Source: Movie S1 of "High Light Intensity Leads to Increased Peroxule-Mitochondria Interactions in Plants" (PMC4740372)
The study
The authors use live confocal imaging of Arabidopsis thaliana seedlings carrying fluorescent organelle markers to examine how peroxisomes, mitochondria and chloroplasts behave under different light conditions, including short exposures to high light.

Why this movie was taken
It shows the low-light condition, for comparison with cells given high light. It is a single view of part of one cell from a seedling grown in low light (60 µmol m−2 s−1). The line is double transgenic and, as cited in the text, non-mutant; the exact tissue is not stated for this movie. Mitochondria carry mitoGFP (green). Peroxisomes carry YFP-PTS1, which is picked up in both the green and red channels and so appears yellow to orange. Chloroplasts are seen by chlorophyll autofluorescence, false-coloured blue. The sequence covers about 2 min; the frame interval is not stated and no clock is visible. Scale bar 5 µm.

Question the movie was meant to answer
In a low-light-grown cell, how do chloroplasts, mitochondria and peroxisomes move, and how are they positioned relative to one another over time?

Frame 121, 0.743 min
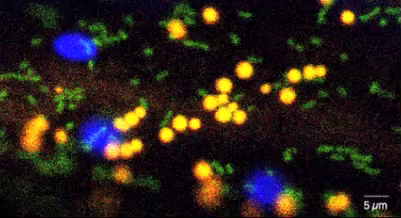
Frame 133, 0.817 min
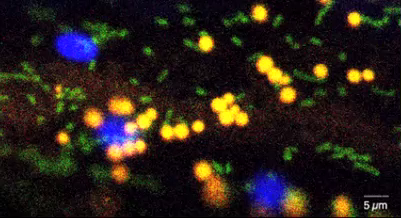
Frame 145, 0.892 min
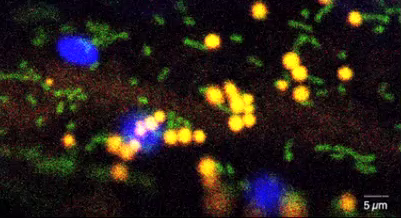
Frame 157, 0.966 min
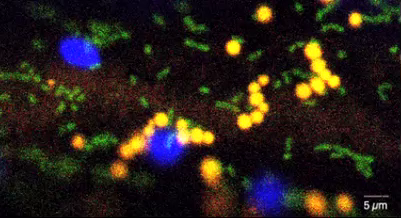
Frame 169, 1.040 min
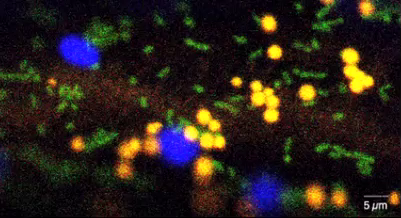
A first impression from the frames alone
A parked peroxisome appears to be handed from a mitochondrion to a passing chloroplast. Seen: a large peroxisome sits beside the same short mitochondria from about 0.68 to 1.04 min. The second chloroplast then reaches it at about 1.08 min. A peroxisome of similar size lies on the chloroplast's lower edge from then on, while the mitochondrial rods stay roughly where they were. The notes described these only as blurred peroxisomes gathering at another depth. Inference: the peroxisome changed partners and was collected by the chloroplast. That would be a direct route by which a photorespiratory three-organelle grouping could assemble from chance meetings. The pickup coincides with blur and crowding, so identity is probable, not certain.

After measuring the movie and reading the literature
Passing chloroplast probably carries off a parked peroxisome
In one low-light plant cell, a peroxisome resting near small mitochondria met a passing chloroplast and probably rode away on it while the mitochondria stayed, but such long rides were rare, were no commoner than chance tracks gave, and the mitochondria may have been mere bystanders.

Two tests go against a special hand-over, so they come first. Across this movie peroxisomes lie within 1.5 µm of a mitochondrion as often as after random shifts, 28% each, with a modest excess only at looser distances. And once a peroxisome reaches a chloroplast edge it does not stay longer than chance: 2 of 34 tracked entries lasted nine images or more, against a mean of 2.5 (0-7) around phantom chloroplasts. That tracker breaks often and missed one event followed by hand, so it is weak, but it gives no support. Depth and attachment cannot be tested in a single plane.

What is seen is real and mostly as described. A large peroxisome rests by two short mitochondria. Between 0.82 and 1.08 min a chloroplast closes from 14.5 to 1.3 µm from its centre. For about 7-9 s the peroxisome abuts the chloroplast while keeping its earlier distance from the mitochondria. The chloroplast then lurches about 5.6 µm and slides past in an image where focus is lost. From about 1.3 min one peroxisome trails it at a nearly fixed offset for about 23 µm. The mitochondria reappear near their old place, and the parking spot is empty. Identity is probable to 1.23 min and uncertain across 1.26 min, where two candidates lie together; I give 70%. One similar arrival, at another chloroplast, opens the movie and lasts at least 22 s. The count is therefore two hand-followed events in one cell.

Peroxisomes within 1.6 µm of a moving chloroplast share 0.44 of its step (0.29-0.59), against 0.14 (0.08-0.21) beyond 6 µm; the classes between overlap with contact. Local flow, a common ER or actin track, or a cytoplasmic pocket would fit as well as attachment.

The paper presents this movie as lacking sustained association, and reports lasting peroxisome-chloroplast contact with exchanging mitochondria after high light or in any1 (Fig. 3; model in Fig. 4). The nearest other paper, PMC8990311, reports clusters under 10 s and occasional 10-14 s stays in unstressed cells, and reads proximity in streaming strands as coincidental. The five other movies opened do not test the idea, since they were only sampled and many peroxisomes were already attached.

I conclude: a probable chance meeting followed by short co-movement, a single-cell example of known behaviour. Partner transfer, tethering and assembly of a photorespiratory trio are not shown.

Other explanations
(1) Chance mitochondrial neighbour (about 80%; compatible with the best explanation): peroxisome centres within 1.5 µm of a mitochondrion 27.9% against 27.8% after random shifts. At looser limits there is an excess (2 µm 43 v 37%, 2.6 µm 58 v 48%, 3 µm 64 v 55%), with no error bar, which shared cytoplasm could give. P's own gap lies in this looser range, so a weak association is not excluded.
(2) Identity swap (about 30%): the traveller is one of the deeper blurred peroxisomes below P. For: blob at fr175, two candidates at fr205, deep cluster rising from y about 195 to 175. Against: continuity to fr199, preserved left-right order, empty site.
(3) Shared streaming or a common pocket, not attachment (about 45%). For: dwell no longer than at phantom positions; co-motion falls off gradually with distance and neighbouring classes overlap; the chloroplast first slides past P. Against: contact class above the far class.
(4) Overlap at different depths (about 20% at first contact). Against for the late phase: both organelles sharp and abutting at fr247-289.

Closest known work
Nearest, opened (passages): PMC8990311. Same: unstressed hypocotyl cells; 47% of peroxisomes and mitochondria moved in tandem; transient clusters (<10 s) around small epidermal chloroplasts; occasional 10-14 s stays of a peroxisome or mitochondrion around a chloroplast; fleeting proximity in streaming strands judged coincidental. Differs: no sequential change of neighbour in the passages read. Left as new: one followed sequence and two hand-followed stays of about 22 s or more, not shown to exceed chance.
PMC4740372 (source, opened): lasting peroxisome-chloroplast association with exchanging mitochondria, after high light or in any1.
PMC13680970 (passages): hitchhiking versus flow in plant organelle movement; no chloroplast pick-up in the passages.
PMC9632854 (passages): peroxisome-chloroplast distance method; cites Gao et al. 2016 on tethering, not read.
PMC13012880 (passages): simultaneous organelle motility; no partner exchange in the passages.
PMC9802074, PMC7935954: search abstracts only.

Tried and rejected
Measurements against the reading: contact dwell against phantom chloroplasts (2 of 34 real entries >=9 images, phantom mean 2.5, 0-7; fraction >=5 images 0.21 real, 0.31 phantom). In the same test entries were commoner than at phantom positions (34 against 19, 12-26), so meetings are frequent but not prolonged. Its limits: 538 track fragments, most entries censored by track breaks; it recovered the P event (15 images, censored) but missed the early hand-followed one, so it has limited power. Close mitochondrial adjacency at chance. Immediate pick-up at 1.08 min rejected. Rods dragged along rejected. Repeated frames handled by reducing 324 frames to 54 images. A looser co-motion run gave 0.39 near, 0.20 at 1.5-3 µm and 0.06-0.13 beyond 3 µm; the bootstrap run is used. Mito distances of 0.00 µm at fr1-13 are a mask artefact and those at fr205-223 are inflated by hidden rods; neither is used. Searches for pick-up or hand-over found none.

